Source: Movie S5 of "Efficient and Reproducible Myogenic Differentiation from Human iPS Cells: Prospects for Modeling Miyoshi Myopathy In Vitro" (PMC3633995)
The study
The authors make human iPS cells carrying a doxycycline-inducible MYOD1 gene, turn them into muscle cells in culture, and use cells from a patient with Miyoshi myopathy, a muscle disease caused by DYSFERLIN mutations, to study the muscle cell membrane.

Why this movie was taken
It is one of three membrane repair assays (patient, patient plus DYSFERLIN, non-disease control). Here the myofibers come from patient iPS cells given full-length DYSFERLIN under a constitutive promoter. The membrane is injured with a two-photon laser in medium containing FM1-43, a dye that fluoresces green when it binds membranes and is used to follow dye entry. The red circle marks the damaged point. Single panel; the printed clock runs from 0.0 to 290.5 s over 106 frames (about 2.8 s apart if even). The methods instead state 10 s intervals, starting 20 s before irradiation, so the exact time of the laser pulse on this clock is unsure. Scale bar 20 µm.

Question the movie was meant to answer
After the laser injury, does the green dye signal in the myofiber change, and if so where and when?

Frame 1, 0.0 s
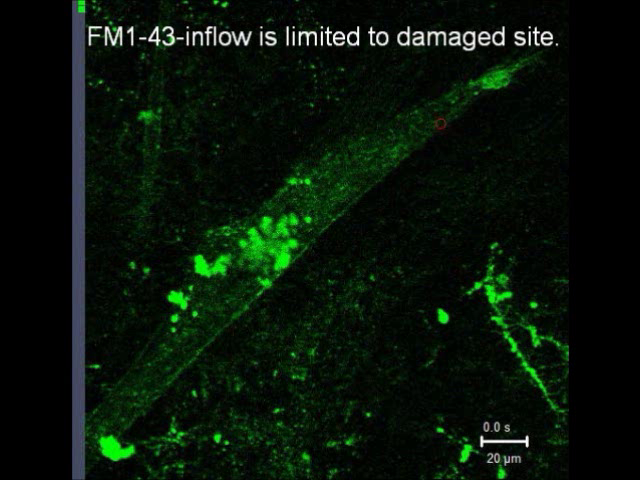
The cell is a long, tapering myofiber made from Miyoshi myopathy patient iPS cells, with full-length DYSFERLIN restored from a constitutive promoter. Its sarcolemma normally keeps millimolar outside calcium away from a cytosol that holds far less. In other muscle preparations, a tear lets calcium rush in, and dysferlin, a calcium- and phospholipid-binding membrane protein, helps bring vesicles and membrane to the wound; laser-wounded healthy human myotubes reseal in about 80 s (PMC7409186). FM1-43 tests that barrier: it fluoresces weakly in water and strongly in lipid, and cannot readily cross an intact bilayer. A hole would admit it to the internal membranes, so signal should build up until the hole closes.

The myofiber now looks unbreached. FM1-43 gives a thin line along the fiber's edge, as expected for dye in the outer leaflet, and only faint, grainy signal across its body. The marked target, at the fiber's margin near its narrowing end, shows no local accumulation, so either the pulse has not come or no entry is yet detectable. Two labelled features predate any visible injury response and should not be counted as wound entry: intense round clusters farther along the fiber, probably endocytosed dye or adherent membrane debris, and an oval swelling of about 11 by 7 µm in the tip, some 27 µm beyond the target, which could be a nucleus or a widening of the thin process.

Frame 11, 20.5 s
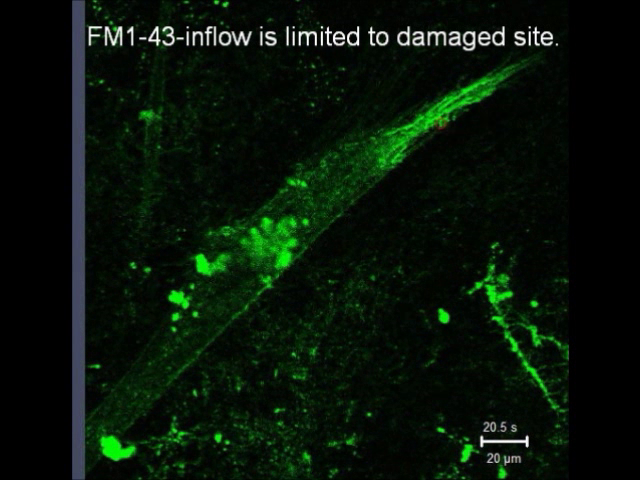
The laser has breached the sarcolemma, and FM1-43 is now reaching membranes inside the myofiber's tapering end. By 5.5 s on the clock a faint focus had formed at the target, so the first detectable injury falls between 0.0 and 5.5 s. By 20.5 s the summed signal in this end has risen nearly fivefold over the 5.5 s increase. The dye fills bright lengthwise strands on both sides of the wound, reaching roughly 30 µm toward the fiber body and along much of the tip. Dye probably enters at the hole and labels internal membranes running between myofibrils, such as sarcoplasmic reticulum, though membrane folds could look similar. A row of small rimmed vesicles or blebs has also appeared along the sarcolemma at the wound.

The injured end is corded rather than clearly narrower. The oval swelling in the tip has lost its separate outline, and its far shoulder has drawn roughly 7 µm toward the wound, leaving faint threads behind it. Calcium entering with the dye may have triggered local contraction, but calcium was not imaged. The rest of the fiber stays dim, so entry is regional so far. This cannot yet be credited to dysferlin-mediated resealing: the signal has only been seen rising, and closure would show as a plateau.

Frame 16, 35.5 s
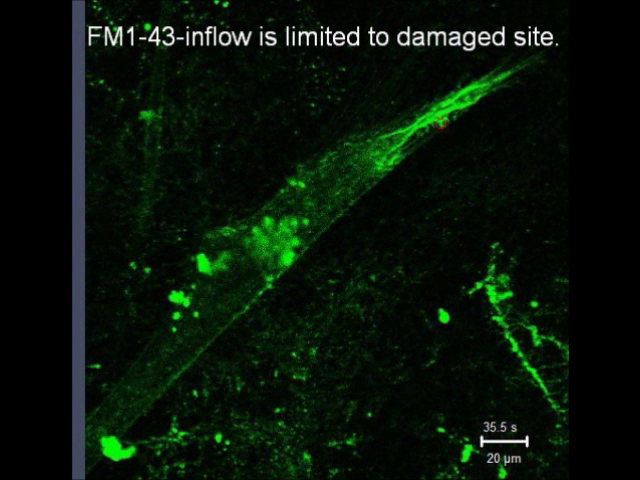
The myofiber's FM1-43 entry has slowed sharply, while its tip is being drawn toward the wound. Summed signal over the labelled end has risen only about 8% since 20.5 s, after the steep jump of the previous step. The strands still end roughly 30 µm from the wound on the body side, but a diffuse patch has brightened around their ends and its edge has moved out about 4 µm, to roughly 35 µm. The fiber farther on stays dim. This slowing would fit a closing hole, perhaps with help from the restored dysferlin. It would also fit internal membranes near the wound trapping incoming dye before it travels further.

Near the target, the separate strands have condensed into fewer, thicker cords, pulled away from a faint marginal line that is probably sarcolemma, where the small rimmed vesicles remain. They could be repair vesicles, blebs or shed membrane. On the tip side an oval outline with dark gaps now lies about 14 µm from the wound. It is probably the tip swelling, which began some 27 µm away, and splayed threads stretch behind it like retraction fibers. Continued local contraction or collapse of the myofibril lattice probably explains both changes, and packing membranes together would brighten the cords without new dye. All of this happened within one 15 s step of the clock, so its order is unresolved.

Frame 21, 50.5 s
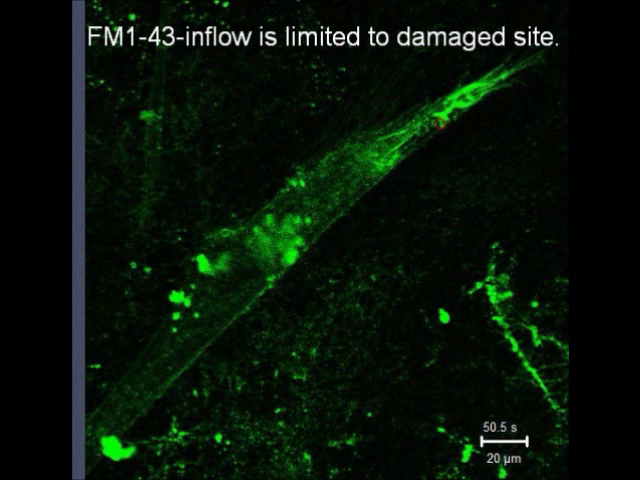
The labelled cords at the myofiber's wound have come apart. At 35.5 s they ran unbroken past the target. Now the tip-side portion, an elongated oval outline with dark gaps inside, ends beside the target in a thick, kinked clump, while the body-side strands are thinner and dimmer, with only grainy signal and rimmed vesicles bridging the two. Contraction or collapse on either side probably pulled damaged myofibrils and their membranes apart. The fiber body is pulling too: the nearest large clusters have moved about 2 µm toward the wound since 20.5 s while debris outside stayed almost still. A bundle lifting out of the optical section could add to the apparent break.

FM1-43 has not flooded the fiber. Summed signal in the labelled end is slightly lower than at 35.5 s, and the patch's edge has moved only about 2 µm more, to roughly 37 µm from the wound. The older clusters also look softer, so some focus change is likely. The dimmer strands argue against strong continued loading there, but loss of structure from the focal plane could hide entry. The clump at the target could include a membrane patch, yet collapsed membranes would stain equally, so resealing remains plausible but unproven.

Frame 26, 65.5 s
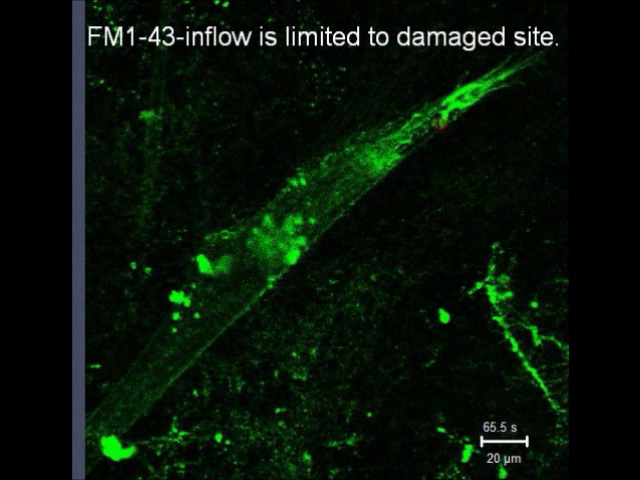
The myofiber is still rearranging its wounded end, but FM1-43 has not clearly advanced into the fiber. On the body side, the long straight strands seen at 50.5 s have given way to short, wavy fragments and a diffuse labelled patch. The patch is centred about 30 µm from the wound, where those strands already ended, and its edge holds near 37 µm. Torn myofibrils probably lost tension and recoiled or collapsed there, carrying labelled membrane with them; this would brighten the patch as the strands fade. Calcium-driven fragmentation of internal membranes, or bundles leaving the optical section, would look similar.

The tip-side oval keeps its dark gaps and is slightly shorter and more compact. It still ends beside the target, with only beaded signal between it and the body-side patch.

About a minute after the first detectable injury, the fiber body and older clusters are little brighter, so the dye remains regional. Summed signal in the wounded end is no higher than at 35.5 s. That fits a sealed or much-reduced opening, possibly with dysferlin's help, and the timing is close to the roughly 80 s plateau of healthy human myotubes (PMC7409186). Membrane near the wound could still be absorbing a slow inflow.

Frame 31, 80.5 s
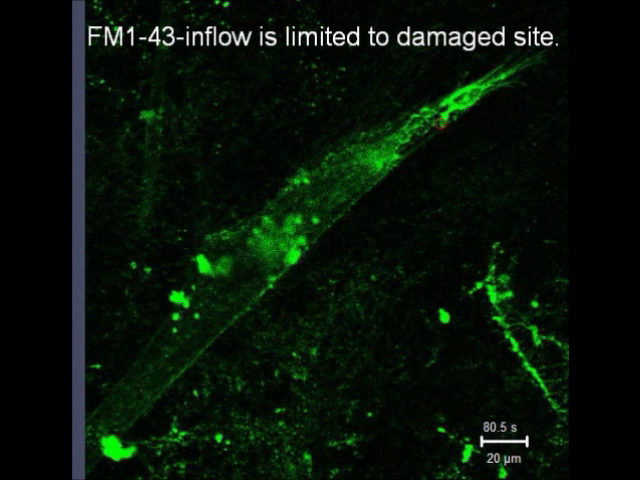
The myofiber's wounded end is still remodelling, but more slowly, and FM1-43 remains confined there. Between the target and the diffuse patch, the wavy fragments now form a chain of rounded loops with dark centres, which reaches closer to the tip-side oval. Damaged internal membranes may be swelling or vesiculating as calcium and water enter, or slack, recoiled membrane may be folding. Large vesicles fusing for repair could also look like this, but no fusion is resolved and dysferlin itself is not labelled.

The tip-side oval has shortened slightly and keeps its dark gaps, so it is an outlined structure rather than a solid plug of membrane. The target itself holds no cap-like patch across it.

The body-side patch has neither advanced nor brightened over this step, and the fiber beyond is little changed. Continued free entry is therefore less likely, supporting a closed or greatly narrowed opening, though local dye trapping is not excluded.

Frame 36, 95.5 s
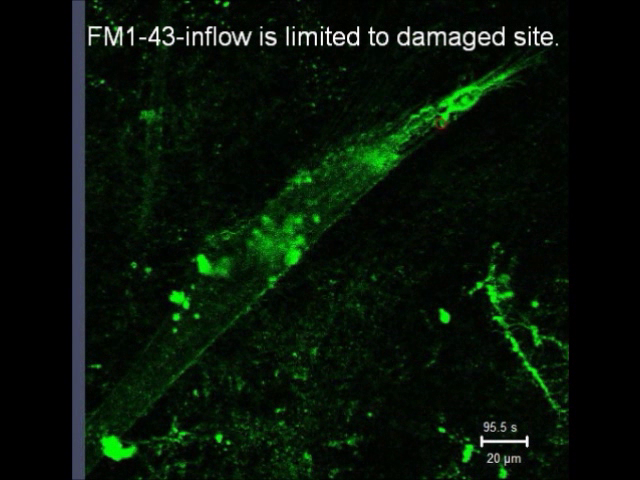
The myofiber's wounded end has nearly settled, and FM1-43 entry shows no clear progress. The labelled patch on the body side is still centred about 30 µm from the wound and its edge has held near 37 µm since about 50 s. The patch is a little brighter than at 80.5 s, but summed signal over the whole wounded end is no higher than at 35.5 s. Label has shifted from the broken strands into the patch more than it has been added. This is the plateau expected if the opening has closed or become very small. Restored dysferlin probably contributes, but this fiber alone cannot show that, and membrane trapping of a slow inflow is still possible.

The dark-centred loops between wound and patch persist with only small shifts, so they look more like stable, swollen or folded internal membranes than vesicles being rapidly consumed by fusion. In the tip-side oval, the dark gaps persist and surround a labelled core, an arrangement that could be a nucleus with a stained envelope or collapsed membrane folded on itself. A thick labelled strand still ends beside the target, but no distinct patch is resolved.

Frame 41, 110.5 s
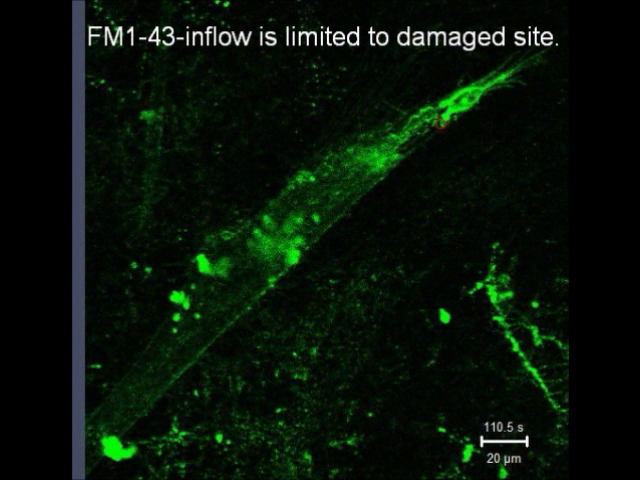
The myofiber is holding FM1-43 at its wounded end, with only minor rearrangement of the membranes already labelled. The body-side patch is still centred about 30 µm from the wound and is no brighter, perhaps slightly more diffuse, while the fiber beyond stays dim. The front has now held through another step, so continued free inflow is increasingly unlikely. A closed or very small opening still fits best, with local dye trapping as the remaining alternative.

Between patch and wound, the dark-centred loops have flattened into longer, narrower outlines, while the tip-side oval has kept its length. The loops are therefore less fixed than the last note suggested. Slack or folded membrane being drawn lengthwise would explain this better than rigid swollen vesicles, though a small focus shift could also do it. A faint, fine process now crosses the fiber's margin beside the loops, possibly a membrane thread coming into focus. The target still shows no distinct repair patch.

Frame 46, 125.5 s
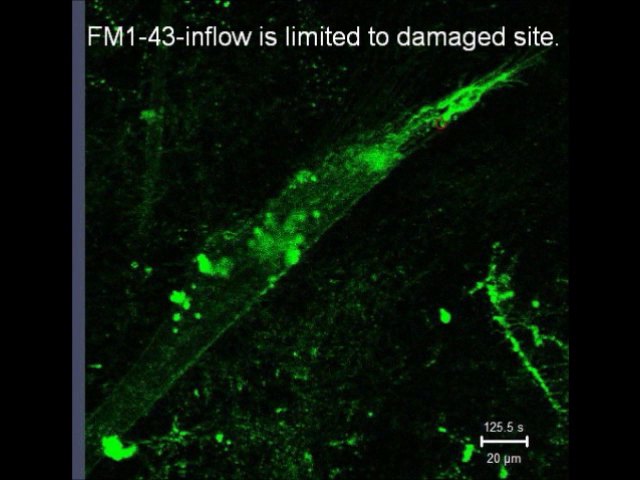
The myofiber still confines FM1-43 to its wounded end, roughly two minutes after the first detectable injury. The body-side patch is again centred about 30 µm from the wound, and no front has moved beyond it. The patch looks slightly brighter and more compact, but the fiber body and older clusters, far from the wound, have brightened or sharpened as well, so a small focus shift explains this better than new dye entry. A closed or very small opening remains the best reading, with local dye trapping not excluded.

Between patch and wound, the flattened loops have given way to finer, mostly lengthwise strands that run closer to the tip-side oval. Slack membrane may be drawing out along the fiber, continuing the earlier trend, but the focus shift could reveal a different layer of the same damaged membranes. The fine process noted across the margin is much fainter, so it was probably only passing through focus. No distinct repair patch is resolved at the target.

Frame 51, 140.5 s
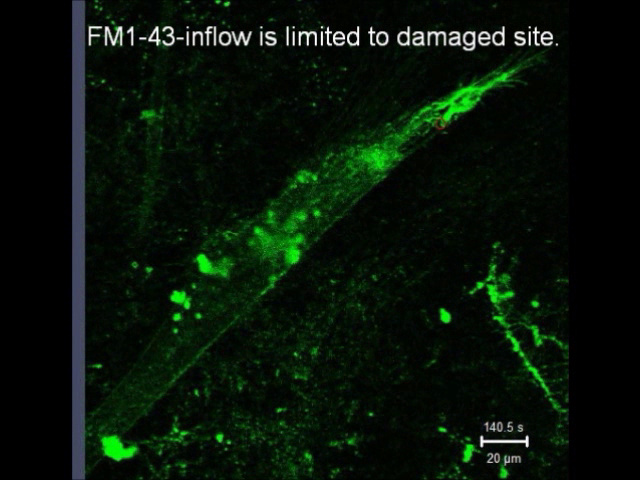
The myofiber changed little over this step, and FM1-43 remains confined to its wounded end more than two minutes after the first detectable injury. The body-side patch is still centred about 30 µm from the wound and is now slightly dimmer and grainier, so the brightening noted at 125.5 s has not continued. That supports reading it as a focus fluctuation rather than renewed dye entry. The fiber beyond shows no spreading front, which still favors a closed or very small opening, although membrane near the wound could be trapping a slow inflow.

Between patch and wound, the fine lengthwise strands persist, so the damaged membranes have largely settled into that arrangement. The dark gaps in the tip-side oval have narrowed a little, perhaps as slack membrane packs together, but a small focus change would look the same. The target still shows no distinct repair patch, so any resealing, and dysferlin's part in it, is inferred from the halted dye front.

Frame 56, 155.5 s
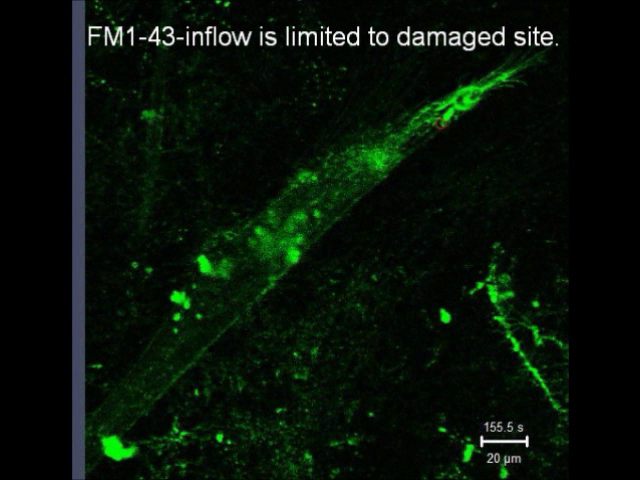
The myofiber still holds FM1-43 at its wounded end, about two and a half minutes after the first detectable injury, and the dye has not moved further into the fiber. The body-side patch stays at the same place and is slightly dimmer and smaller. The fiber body, the older clusters and the sarcolemma line beside them have also faded, so bleaching or a small focus shift explains this better than dye leaving the patch. Clear, continued loading should have brightened it, so a closed or very small opening is still favoured, although bleaching could mask a slow inflow.

The tip-side oval has shortened from about 16 to 11 µm with little change in width, becoming a ring-like body with a labelled core. A short, thick strand beside the target now stands apart from it. The body probably rounded up as its connection to the wounded membranes gave way, although movement through focus could contribute. The strand predates this step, so it is not evidence of a new repair patch.

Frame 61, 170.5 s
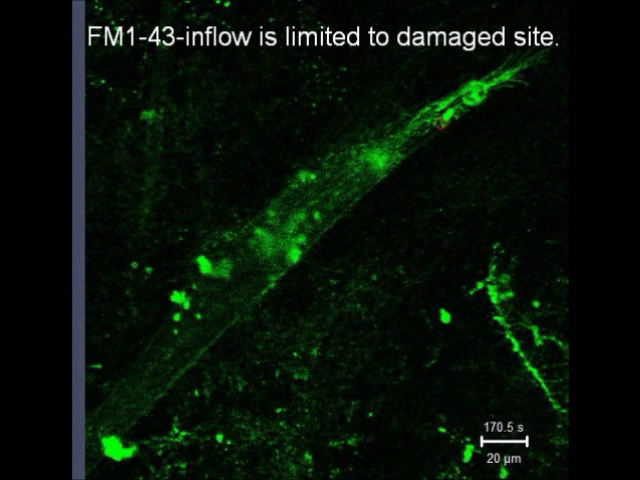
The myofiber's ring-like tip body shifted within one 15 s step, while FM1-43 stayed confined to the wounded end. The body moved roughly 3–4 µm toward the tip and became rounder, whereas the short, thick strand beside the target stayed in place. Drift of the whole fiber would have carried both together. The same tip-side structure had been drawn toward the wound during the first half minute, so it is probably recoiling now that its hold on the wounded membranes has loosened. A different layer coming into focus is the main alternative.

On the wound's body side, the strands run straighter and more lengthwise, and similar fine lines now show through the fiber near the patch. Slack membrane may be pulling taut, but the older clusters also changed in sharpness, which favours some focus shift.

The body-side patch is still centred about 30 µm from the wound without clear brightening. That continues to favour a closed or very small opening, with no distinct repair patch resolved.

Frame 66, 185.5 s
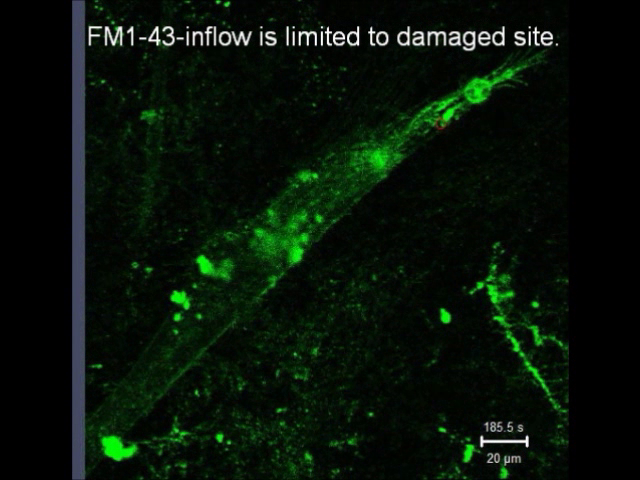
The myofiber's ring-like tip body is still creeping toward the tip, while FM1-43 remains confined to the wounded end about three minutes after the first detectable injury. The body has moved another 1–2 µm tipward, less than in the last step, and has rounded up further, whereas the short, thick strand beside the target has stayed in place. Two successive shifts in the same direction favour real, slowing movement over a focus change, probably from residual tension or contraction in the tip. Rounding could mean local swelling or slack membrane curling up.

Between patch and wound, the strands are more sharply separated, and the fiber's margin near the older clusters looks slightly wavier. The body may be relaxing or shifting a little, although a small focus change would look similar.

The body-side patch is still centred about 30 µm from the wound, with no spreading front beyond it, so a closed or very small opening remains favoured, with local dye trapping not excluded.

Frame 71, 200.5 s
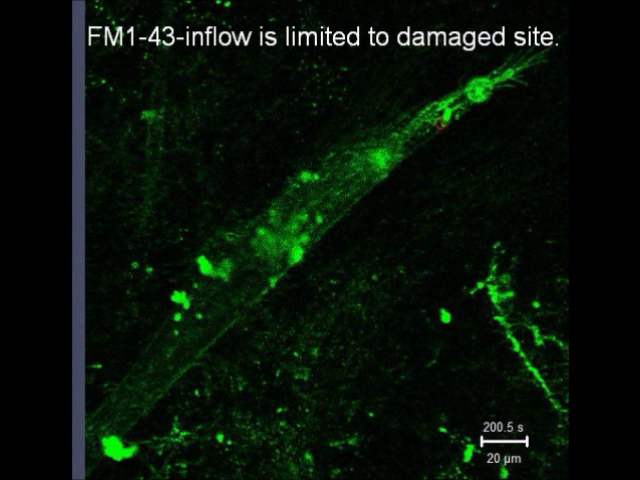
The myofiber's tip-side membranes have nearly stopped creeping, and FM1-43 remains confined to the wounded end more than three minutes after the first detectable injury. The ring-like loop has moved less than 1 µm further tipward, continuing the slowdown expected as residual tension runs out. Its dark gaps have partly filled with label, so it may be collapsing into a compact membrane ball, although a slightly different optical section would look the same.

The short, thick strand beside the target has turned more crosswise while staying next to the wound, so it is not rigidly fixed as earlier notes implied; slack in the surrounding membranes probably lets it pivot. The strands between patch and wound have drawn closer into a finer mesh. The fiber's margin is smoother again, so its waviness at 185.5 s was not lasting relaxation.

The body-side patch is no brighter and the fiber beyond shows no new front, still favouring a closed or very small opening.

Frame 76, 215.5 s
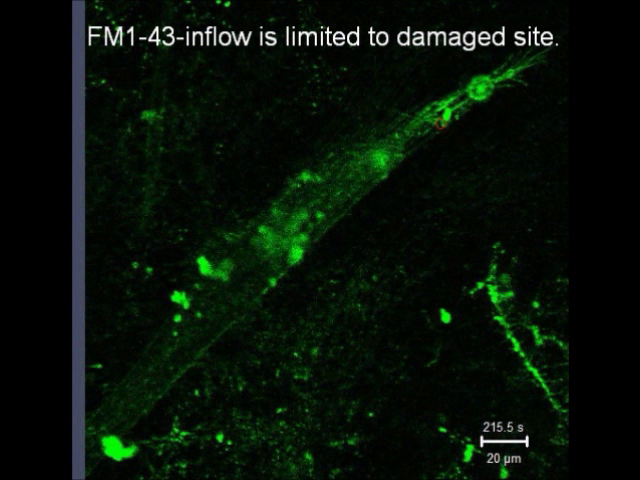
The myofiber still confines FM1-43 to its wounded end about three and a half minutes after the first detectable injury, and its damaged membranes have shifted only slightly. The body-side patch ends where it did and is dimmer. The fiber body, the sarcolemma line and some older clusters have faded with it, so a small focus shift, perhaps with bleaching, explains this better than dye leaving. Without a brighter patch or a new front, a closed or very small opening remains favoured, though fading could hide a slow inflow.

The ring-like loop has crept about 1 µm further tipward and its dark centre is clear again, so the filling at 200.5 s was not collapse into a compact ball. The mesh between patch and wound has again resolved into straighter, lengthwise strands; residual tension could be pulling slack membrane taut, but the focus change may simply expose another layer. The short strand stays beside the target, where no distinct repair patch is resolved.

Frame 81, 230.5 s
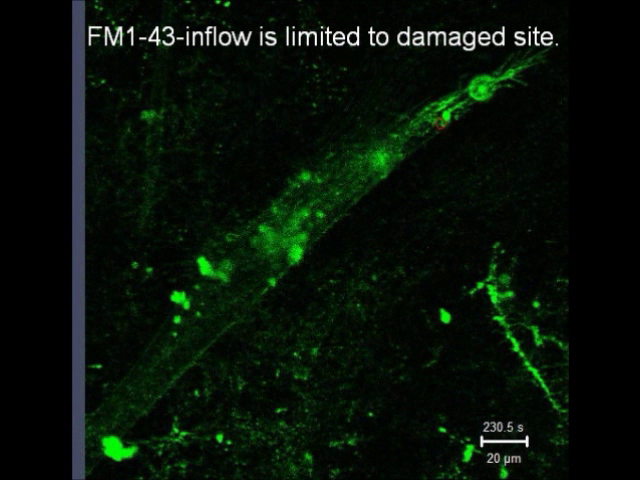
The myofiber still confines FM1-43 to its wounded end nearly four minutes after the first detectable injury, and only the already-labelled membranes there have changed. The body-side patch keeps its position and is slightly more diffuse, with no front beyond it. That again favours a closed or very small opening, with local trapping of a slow inflow not excluded.

The short strand beside the target has become a smaller, rounder body without leaving the wound. Slack membrane may be rounding up, but a strand tilting through the optical section would look the same, and its shrinkage argues against it being a growing repair patch. Between patch and wound, the lengthwise strands have again broken into a finer, wavier mesh, so the straightening at 215.5 s was not lasting tension. The ring-like body's tipward movement has slowed to about half a micrometre or less in this step; the label reappearing around its centre probably reflects a slightly different layer, since this has come and gone before.

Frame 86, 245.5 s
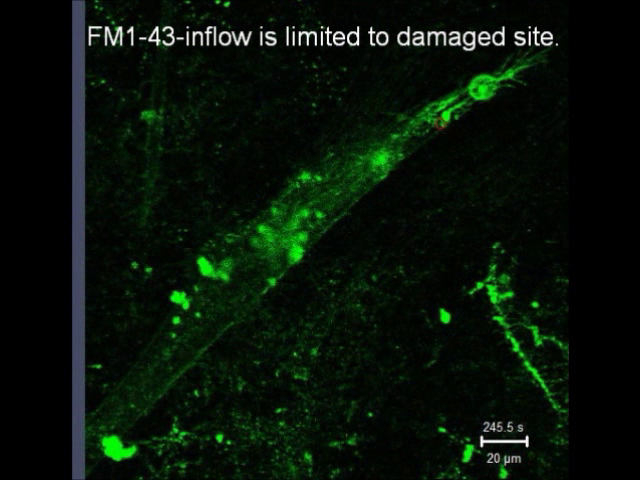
The myofiber still confines FM1-43 to its wounded end, about four minutes after the first detectable injury. The body-side patch is slightly brighter and sharper, but it has not moved. The older clusters have sharpened too, and fine lengthwise streaks now show in the fiber between them and the patch. A small focus shift explains this better than new dye, since renewed inflow should strengthen from the wound outward rather than sharpen structures that were labelled before injury. A closed or very small opening therefore remains favoured, with local trapping of a slow inflow not excluded.

The small round body beside the target now appears drawn out again, with a short strand running from it toward the ring-like tip body. Its rounding at 230.5 s was therefore probably a tilted view rather than membrane rounding up. The ring-like body again shows a labelled core inside a clearer ring, and it has crept tipward by only about another half micrometre, so the movement is slow but not clearly over. No distinct repair patch is resolved.

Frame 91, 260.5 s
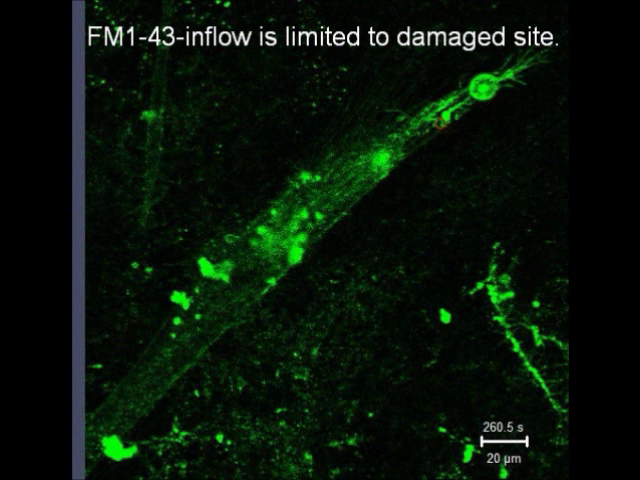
The myofiber's FM1-43 front is still holding more than four minutes after the first detectable injury. The body-side patch is slightly brighter in the same place, and the lengthwise streaks between it and the older clusters stand out more. A slow leak along internal membranes could do this, but the fiber's far end and an uninjured thin neighbouring process have brightened slightly too, and the older clusters look crisper. A small focus shift, bringing more dye-labelled membrane into view, explains all of these better than inflow from one wound. A closed or very small opening is still favoured, although this brightening makes a slow inflow harder to exclude.

Beside the target, the round body is about the same size and its thin strand still runs toward the ring-like tip body, so the membrane there is not building into a visible repair patch. The ring-like body has barely moved, and its labelled core persists, so the tip is close to settled. A fine, curled thread at the margin between patch and target probably only came into focus, like the one at 110.5 s.

